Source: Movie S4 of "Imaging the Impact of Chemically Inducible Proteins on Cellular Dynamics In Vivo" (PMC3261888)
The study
The authors combine a drug-controlled protein tag with long-term confocal imaging of human breast cancer cells (MDA-MB-231-luc-D3H2LN, "231LN") growing in the chorioallantoic membrane of living shell-less chick embryos. A protein carrying the FKBP-DD tag is made constantly but degraded by the proteasome unless the small molecule Shield-1 binds the tag.

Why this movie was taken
It is the long-exposure test of tunable E-cadherin, a cell-cell adhesion protein, in a micrometastatic colony. Cells were injected into a vein and left to grow for five days; Shield-1 was then given intravenously to an estimated final 1.0 µM. Left panel: E-cadherin-zsGreen-DD alone (green). Right panel: the same field merged with tdTomato, which fills the cytoplasm (shown orange). No vehicle control is included in this file. Each frame is a maximum intensity projection of a 3D stack, one every 15 min; the printed clock runs from 00:00 to 41:15 h. Its exact offset from injection is not stated. Scale bar 25 µm.

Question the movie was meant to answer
Do the amount and location of tagged E-cadherin, and the shape and arrangement of the tumour cells, change during Shield-1 treatment, and if so when and for how long?

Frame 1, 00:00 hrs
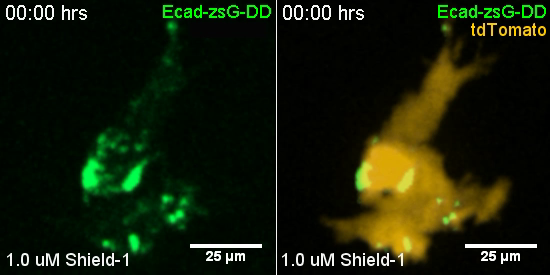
This is a small metastatic colony: a few human breast cancer cells that were carried in the blood, lodged in the chick membrane and grew there for five days. Cytoplasmic tdTomato shows their shapes. E-cadherin normally spans the plasma membrane, binds E-cadherin on a neighbour and couples through catenins to actin, so contacts can strengthen and cells pack together. Here the cells constantly make a tagged version whose unstable DD domain sends it to the proteasome. Shield-1 binds and stabilises that domain, so the protein should build up, and the experiment asks whether this changes its location and the colony's form.

At clock zero the colony is loosely organised and looks invasive. One long arm ends in fine branches, spiky protrusions spread from the opposite side, and a compact, tdTomato-rich cell body, probably rounded or thicker, sits between them. Tagged E-cadherin is already present, concentrated in two large patches flanking that body and in scattered puncta, with only faint signal along the arm. The patches may be contact sites, but the projection cannot separate membrane from underlying vesicles; the puncta are probably endosomes, secretory cargo or zsGreen aggregates. This starting pool could reflect incomplete degradation or Shield-1 already acting, since the clock's offset from injection is unknown.

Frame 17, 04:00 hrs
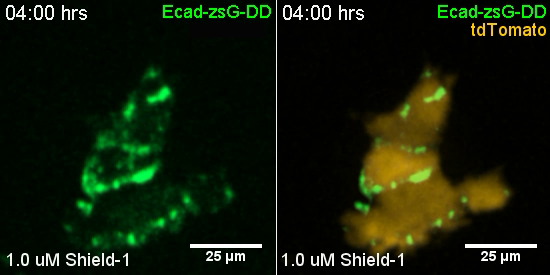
The cells are drawing in and reorganising around shared borders, where tagged E-cadherin is collecting. The long "arm" now looks like a separate cell, or at least a separate lobe: it shortens, loses its branched tip, and at about 02:00 a tdTomato-poor gap opens between it and the compact middle cell. A second gap opens below the middle cell, with E-cadherin clusters at its edge. Both close by 02:45, and the old patches give way to a near-continuous band along the lower border, then a thinner broken one along the upper border by 04:00.

This fits cadherins binding across re-formed contacts and being trapped there, probably with actin helping to spread the junction. The early dip is not clearly a loss of protein: by 01:45 E-cadherin and tdTomato have both fallen by about a quarter, as they would if the middle body flattened or shifted in depth. The recovery is specific, because E-cadherin then rises by roughly half while tdTomato stays level, so stabilised protein is accumulating as well as moving. Puncta along the outer lower edge have no visible tumour-cell partner and may be vesicles or unpaired clusters. Without a vehicle control, Shield-1's role remains unproven.

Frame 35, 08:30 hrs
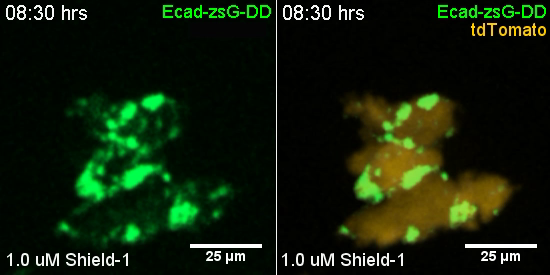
The cells are building up tagged E-cadherin and gathering it into larger clusters, while the colony changes shape without yet shrinking. Total E-cadherin signal climbs by about half and clusters more than double in average size, with tdTomato nearly level, so this is net accumulation, as expected if Shield-1 is sparing the protein, and not redistribution alone. The climb is steepest before about 07:30 and then flattens. The middle cell's lower border thickens until about 07:00, when it is nearly continuous with a large patch at one corner; by 08:30 it has separated again into two patches, so this junction is still being remodelled. Faint signal around a dark centre in the middle cell, clearest at 07:00–07:45, may be secretory or endosomal protein around the nucleus.

The upper cell shortens and rounds, though it still extends a ragged protrusion, and the colony as a whole covers as much area as at 04:00, so more E-cadherin has not yet meant compaction. The side lobe, joined by a narrow neck at 04:45, becomes broadly apposed to the lower cell. Nearby puncta merge into a grainy cluster from 05:30, so some that I called partnerless may mark this contact; the graininess also fits packed vesicles or zsGreen aggregates.

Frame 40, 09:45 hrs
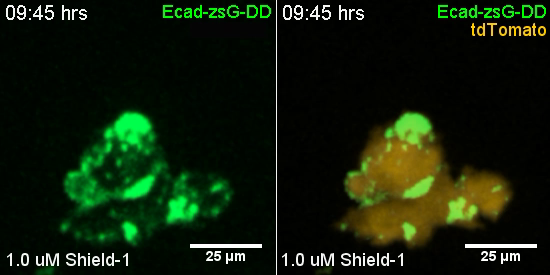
The upper and middle bodies abruptly contract into one rounded mass, after an hour in which their E-cadherin was still consolidating. From 08:45 the middle cell's two lower patches rejoin, and by 09:30 a nearly continuous hook of E-cadherin wraps its side and lower border, while the upper cell extends and withdraws short tdTomato-filled protrusions. Then, within 15 minutes, the upper cell is no longer distinct, its chain of clusters is replaced by a large E-cadherin cap, and a small round lobe rimmed with E-cadherin appears at the flank, where the hook breaks up.

That is probably too fast for new synthesis to explain. Cortical actomyosin contraction could sweep existing clusters together and squeeze out a bleb. The upper cell may have been pulled onto or over the middle one, or both may be lobes of a single cell rounding for mitosis; early apoptosis also fits. The lower cell and side lobe change little, so the trigger looks local, and the patch facing the lower cell persists, suggesting that contact survived.

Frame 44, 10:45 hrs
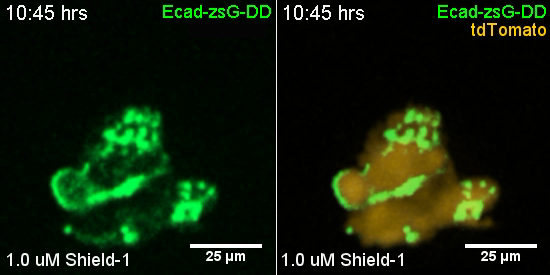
The colony is relaxing from the sudden contraction while the junction between the middle and lower cells lengthens. The E-cadherin cap opens a central hole by 10:00, forms a broken ring by 10:30 and is a field of separate clusters by 10:45. This fits cortical tension easing so that gathered clusters spread again, though endocytosis could contribute. Meanwhile the patch facing the lower cell extends into a nearly continuous band reaching the flank lobe, probably by cadherin capture along the contact.

The flank lobe persists and enlarges, with tdTomato inside and a sharper E-cadherin rim. Ordinary blebs retract within minutes, so my bleb reading now looks unlikely; a stable lobe or a small, separate cell fits better. Its outer rim faces no visible tumour cell, so surface E-cadherin need not mark a junction. No fragmentation or clear division appears, weakening apoptosis and leaving mitosis unsupported.

The side lobe briefly sharpens to a point at 10:00, then draws in by 10:15 as its clusters crowd together, so remodelling is no longer confined to the upper cells.

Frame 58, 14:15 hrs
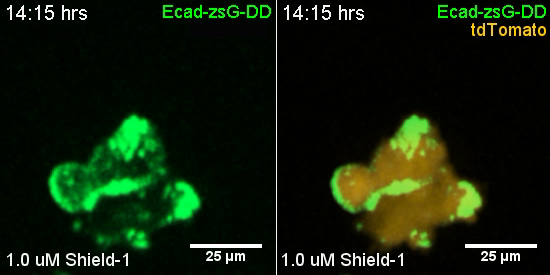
The colony alternates between exploring and contracting at its free edges, while the contact between the middle and lower cells holds. The upper cell extends a lobe that forks at 12:00 and still reaches outward at 13:00, its E-cadherin clusters spread along it; by 13:45 the lobe has withdrawn and they crowd into a cap, compact at the tip by 14:15. The side lobe does the same earlier: its E-cadherin-poor point, out at 11:15–12:00, is gone by 12:30 as clusters merge into a dense cap.

Caps following retraction again suggest that actomyosin shortening gathers existing clusters, and this repetition makes mitotic rounding a poor explanation for 09:45. The side-lobe cap now lies on an outer edge with no visible tumour-cell partner, so my reading of it as a contact with the lower cell looks doubtful.

The middle–lower band thins toward the flank lobe at 11:15, then recovers and thickens by 13:00, fitting cadherins held by paired binding. The flank lobe persists, gaining surface puncta and a thicker outer rim.

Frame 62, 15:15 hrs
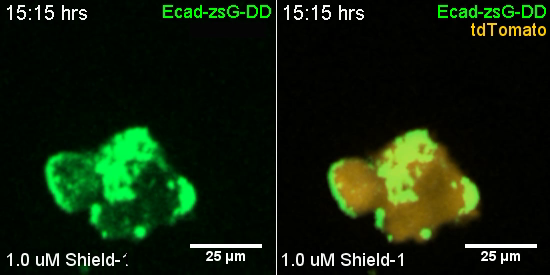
The colony rearranges its E-cadherin abruptly for a second time, and the long-lived contact between the middle and lower cells loses its band. Until 15:00 the changes are gradual: the upper cap splits into two clusters by 14:45, while the band shortens, thickens and breaks from its end beside the flank lobe. Then, within 15 minutes, the upper tip draws down slightly and its clusters join what was probably the band in one grainy field across the upper and middle cells.

As at 09:45, this speed points to movement of existing protein more than to new synthesis. Unlike that event, the colony's footprint shrinks by only about 3%, so a strong inward contraction is less convincing; a cell rolling over its neighbour, or cortical flow across the cell surface, could give the same projected view. tdTomato shows no gap, so the cells may still adhere, but my view that paired binding held this junction steady now looks too strong.

The flank lobe enlarges and keeps its outer rim; a short rod, perhaps the band's broken end, stays on the lower cell's margin. The side lobe's brief tdTomato-filled point at 14:45 also withdraws.

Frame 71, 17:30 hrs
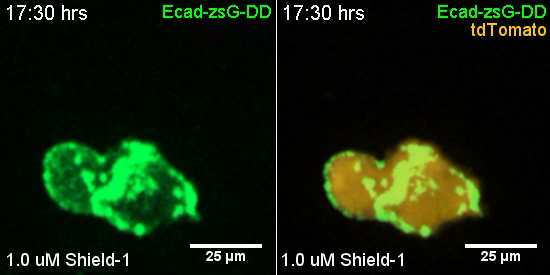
The colony gathers E-cadherin into a central patch and then, in one abrupt step, redraws it as a long band along the side where the main mass meets the flank lobe. The grainy field first draws away from the upper tip into a dense central patch by 16:30, leaving a separate cap, and the patch breaks into branching clusters through 17:00. Total signal reaches a new high during this time, about 15% above that before 15:00, although tdTomato rises too. At 17:15 the clusters still lie across the mass; by 17:30 a thick band runs from the upper tip to the notch below the lobe, joining the lower cell's margin where the short rod lay.

Such speed again means existing protein was moved. Clusters could have flowed with cortical actin and been captured at a contact, so the loss at 15:15 may be turnover of one junction and not lasting loss of adhesion. A fold of the cell surface, or cells turning so that a sheet of clusters is seen edge-on, remains possible.

The flank lobe enlarges and rounds, and its thick outer rim becomes thinner, beaded and more complete, while clusters appear near the band. This strengthens the separate-cell reading. The side lobe extends an E-cadherin-poor protrusion at 17:00, then mostly withdraws it as its cap stretches along the edge.

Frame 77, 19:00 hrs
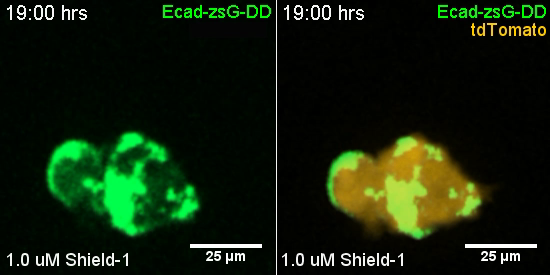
The cells are sweeping E-cadherin into caps and a central mass, and the flank lobe is becoming polarised. Its beaded, nearly complete rim brightens unevenly after 18:00 and by 18:15 is a thick crescent on the side away from the colony, while the lower rim fades. An E-cadherin-poor, tdTomato-filled protrusion then appears in the notch below the lobe from 18:30. If it belongs to the lobe, cortical actin flow may be carrying clusters rearward, though its owner is unclear.

The long band does not last: its upper part thins and separates from the tip cap by 18:15, and its protein gathers into a patch within the main mass, which lengthens to the lower margin by 19:00. My reading of it as a captured junction with the flank lobe now looks weak; a moving cortical fold or cluster field fits better. A small inner cluster, linked to the patch from 18:45, may still mark contact there.

A thin curved strand at 18:45 may trace the upper–lower cell border. The side lobe's cap fragments as an E-cadherin-poor tip extends.

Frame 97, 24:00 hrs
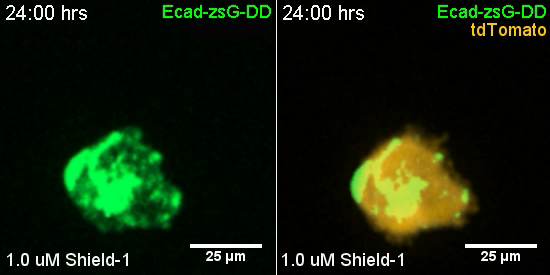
The colony first disperses its E-cadherin clusters for hours, then contracts as a whole within 15 minutes. By 20:45 the lobe's outline takes in the protrusion in the notch, and by 21:30 its rim runs down that side, so the protrusion probably belonged to the lobe. From 21:30 to 22:15 the side-lobe cap breaks up, the central patch shrinks and grains appear across the cells, while the side lobe sends out a ragged, E-cadherin-poor extension. Weaker cortical tension could scatter surface clusters; E-cadherin also falls relative to tdTomato, so some endocytosis or degradation is possible.

The central patch regrows by 23:15 with a streak along the lobe's border, but at 23:45 the lobe still bulges and the side extension is still out. By 24:00 the lobe is pressed against the main mass, the notch is gone, the extension has withdrawn, and the colony covers about a sixth less area; the lobe's grains are now a thick outer crescent and a band follows its border from the upper tip. Opposite ends withdrawing together suggests a shared actomyosin contraction, or a squeeze from the surrounding living membrane, which carries no label. Adhesion slowly zipping the gap shut fits this speed poorly. Fine protrusions persist on the upper edge, so exploration has not stopped.

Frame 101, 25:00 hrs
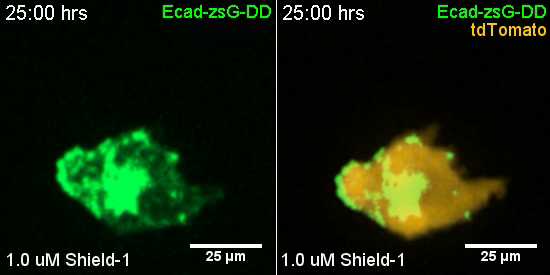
The colony finishes its contraction and then springs back out. By 24:15 the cells are rounder, and the flank lobe's crescent, the border band and the central patch have merged into one E-cadherin mass that lasts through 24:30. The colony is now about a quarter smaller in outline than at 23:45 while its tdTomato becomes much brighter, so the cells have heaped up in depth. Total E-cadherin signal barely changes as the mass forms, so the merger is largely existing protein brought together and overlapped in projection, not synthesis. By 24:45 the lobe bulges out again with its own rim and grainy interior, leaving a compact central patch.

The notch partly reopens, so its closure was reversible and made no lasting junction. A relaxing actomyosin contraction or release of an outside squeeze would both do this, and the tight reversibility makes cell death or division unlikely causes. tdTomato stays continuous, and a streak from the patch along the lobe's border could still mark contact.

Meanwhile the side lobe pushes out a long, tdTomato-filled, E-cadherin-poor protrusion opposite the flank lobe, and the upper edge spikes by 25:00. Concentrated E-cadherin therefore still coexists with active exploration.

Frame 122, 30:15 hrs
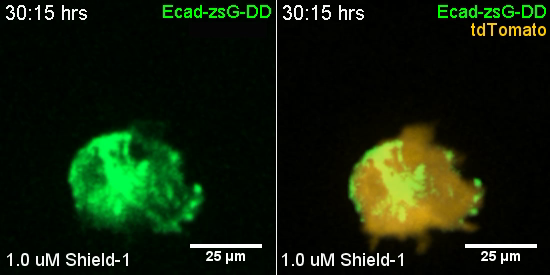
The colony is compacting again, this time over hours, as the flank lobe is drawn against the main mass and E-cadherin concentrates along their border. The central patch breaks into clusters by 26:45, then condenses by 27:30 into a band that runs from the upper edge into the mass, thickens and lasts through 29:30. A slow closure with a persistent band fits cadherin capture along a widening contact, unlike the brief squeeze at 24:15. Total E-cadherin stays nearly level through these hours, so the band is built mainly by gathering what is already there. By 30:15 the band frays into radiating streaks, so it is still being remodelled, perhaps along actin bundles; a cortical fold or overlapping cells could look similar.

The side lobe keeps its long, E-cadherin-poor protrusion until about 28:00, then retracts it by 28:30 as clusters line up at its outer edge, repeating the earlier retraction-and-cap pattern. The outline is smoothest then. By 30:15 a blunt upper protrusion and fine lower ones have emerged, all tdTomato-filled and E-cadherin-poor, showing that compaction has not abolished exploration.

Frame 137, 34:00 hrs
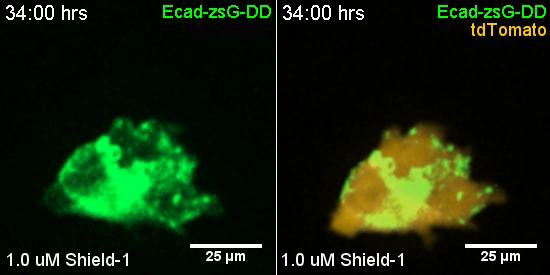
The flank lobe now behaves like a distinct cell, holding a broad border with the main mass for hours and then probably reaching away from it. By 31:00 the radiating streaks gather back into a dense band, and through 33:30 E-cadherin rings the lobe around a persistent dark centre. That centre is probably a nucleus excluding membrane and vesicle protein, which strengthens the separate-cell reading. The band's persistence favours cadherin capture at a contact, though its width suggests that overlapping membranes or vesicles also contribute. After more than ten hours with little net gain, total E-cadherin starts to climb again, by nearly a fifth; tdTomato rises about half as much, so part of the gain may come from the cells' changing shape or depth.

The lobe becomes teardrop-shaped by 33:30, then flattens within 30 minutes: its outer rim thins, protein concentrates centrally and along the lower edge, and an E-cadherin-poor, tdTomato-filled protrusion extends away from the colony. This reverses the outward crescent seen at 18:15. In other cells, cadherin contacts can direct protrusion toward free edges [PMC2913244], which could apply here, but the lower cell might own this extension.

The upper cell gains edge clusters and the side lobe keeps extending a point, so abundant E-cadherin has not locked the colony into a smooth, static cluster.

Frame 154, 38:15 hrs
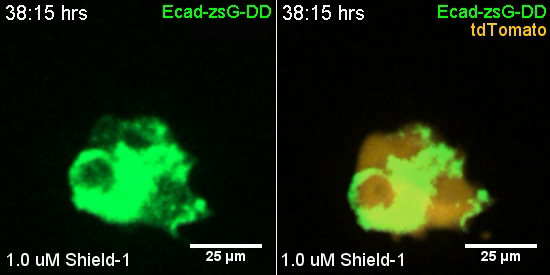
The flank cell completes another cycle of reaching out and pulling back, ending rounded against its neighbours. Its tdTomato-filled, E-cadherin-poor protrusion probes repeatedly: a thin tip at 34:30, blunt at 35:15, longest at 35:30–36:00. It is shorter and blunt by 37:45, then vanishes within the next 15 minutes as the whole cell rounds up, so the protrusion was probably its own and not the lower cell's. By 38:15 a thick E-cadherin ring surrounds its dark centre, again fitting actomyosin contraction that gathers existing clusters.

Rearrangement is not the whole story. Total E-cadherin signal rises by about a sixth in this interval while tdTomato falls, and the saturated area more than doubles, so the true gain is probably larger. Stabilised protein is accumulating again.

For much of the reach, an E-cadherin rod with a bulbous end stays between the flank and upper cells. It joins the central mass at 35:30, loses most of its shaft at 35:45 and is rebuilt by 36:00, so this likely contact is remodelled while one cell explores. Three E-cadherin-poor bodies around it suggest at least three cells. The mass broadens and absorbs the rod by 38:15.

The side lobe's point also retracts and clusters line its edge, while the upper cell bulges out an E-cadherin-poor lobe, so compaction remains uneven.

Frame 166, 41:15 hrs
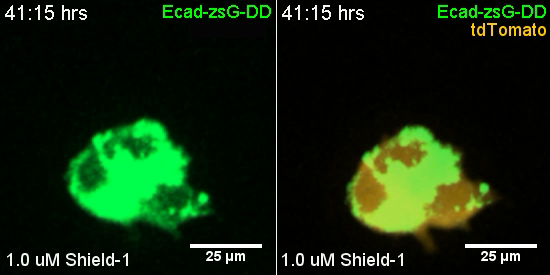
The colony ends the movie compact and rounded, with three E-cadherin-poor bodies packed around a broad mass of tagged E-cadherin. It is not the tightest state seen: the brief contraction at 24:15–24:30 covered about a fifth less area. This one, however, holds for three hours with little change in outline. The upper cell's bulge draws in by 39:45 as clusters spread across it, and its outline stays nearly flush with the flank cell through 41:15. A bright cluster persists where the two meet at the free edge, fitting cadherin capture and tension at a contact. Total signal levels off while the saturated area keeps widening, so saturation may hide further gain.

Under the uniformly saturated mass, tdTomato drops sharply along an oblique line, brighter on the flank cell's side. This suggests a border between cells of different brightness or thickness. The mass spreads widely to either side of it, so it is probably not one junction but also surface clusters, vesicles or overlapping membranes. The flank cell's dark centre becomes angular, so it may be partly a cluster-free area and not simply the nucleus I inferred.

The side lobe gathers its edge clusters into a round spot, yet an E-cadherin-poor tip extends past it by 40:45, and a thin tdTomato-filled process lengthens below the colony. Over 41 hours, E-cadherin accumulation accompanies compaction without abolishing exploration; without a vehicle control, this cannot be assigned to Shield-1.

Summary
The tumour cells constantly make tagged E-cadherin that is degraded unless Shield-1 binds its DD domain. Stabilised protein can reach the membrane, pair across contacts and couple to actin. At 00:00 the colony is loose, with a long branched arm and spiky edges, and E-cadherin sits in a few patches and puncta. By 04:00 the arm has drawn in and E-cadherin lines cell borders; by 08:30 it is far more abundant, in larger clusters, though the colony still covers as much area. An abrupt contraction at 09:45 and slower rounding through 15:00 then make it compact. Existing E-cadherin is repeatedly rearranged within 15 minutes: a middle–lower band builds by 10:45 and is lost at 15:15, and a new band appears at 17:30 and soon breaks up. At 24:00 the whole colony contracts, is smallest at 24:15–24:30, and springs back by 24:45. The flank cell is drawn in more slowly by 30:15, reaches out from about 34:00 and snaps back at 38:00. By 41:15 the cells are compact around a broad E-cadherin mass. Cadherin capture and actomyosin contraction probably act together.

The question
The movie answers this partly. Tagged E-cadherin rises in stages: after a shared early dip in both markers, it roughly doubles by 07:30, reaches a first high at about 16:00–18:00, sags slightly to 24:00–27:00, then climbs again from about 31:00 to a plateau after 38:00. The final signal is more than three times the starting level while tdTomato falls, so it is not simply cells becoming thicker; saturation makes this a minimum. Location changes throughout, and no single junction pattern persists. Shape changes later than amount: the arm draws in by 04:00, but the footprint shrinks by about a fifth only between 09:30 and 15:00, expands again during the reach at 34:00–37:00, and protrusions never stop.

Companion movies make a drug effect more plausible without proving it. At 0.2 µM a colony stays branched with only sparse E-cadherin puncta for 12 hours; at 0.5 µM E-cadherin rises and outlines cells over 12 hours, and protrusions return later. Untagged-by-cadherin zsGreen-DD under vehicle shows only a few puncta in living colonies. Each is one colony with its own display settings. Without an E-cadherin colony given vehicle, a pre-treatment baseline or the clock's offset from injection, neither change can be firmly assigned to Shield-1, nor compaction to E-cadherin.

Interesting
1. E-cadherin caps or rims form on free edges after protrusions retract, as at 12:30, 14:15 and 38:15. Cortical actomyosin flow may gather unpaired clusters. The pattern is clear; the mechanism is moderately likely. The whole-colony squeeze at 24:00 could instead come from the unlabelled host membrane. Image an actin reporter and the host tissue alongside and inhibit myosin II, checking whether retraction still produces caps.

2. New protrusions are usually E-cadherin-poor, even when the protein is abundant (30:15, 41:15). In neural crest, N-cadherin contacts suppress Rac and favour protrusion at free edges [PMC2913244]; something similar may act here, or thin protrusions may simply hold too little signal to detect. Confidence in the mechanism is low. Compare a membrane marker and Rac activity, with wild-type and adhesion-dead tagged E-cadherin.

3. The flank body, first seen as a small lobe at 09:45, enlarges and behaves like a separate cell. It could be an emerging neighbour, a daughter cell or a persistent lobe. Late in the movie a sharp step in tdTomato runs under the E-cadherin mass, supporting a cell border there. I am moderately confident that it is a separate cell and unsure of its origin. A nuclear label, mosaic colours and unprojected stacks could resolve this, and show whether the central mass is junction, vesicles or overlap.

4. E-cadherin climbs again after about 31:00, long after the first rise levelled off. More Shield-1 reaching the cells, slower turnover of paired or clustered protein, or cells changing depth could explain it. The rise is clear; the cause is unknown. Measure Shield-1 in blood over time and compare with zsGreen-DD that cannot adhere.

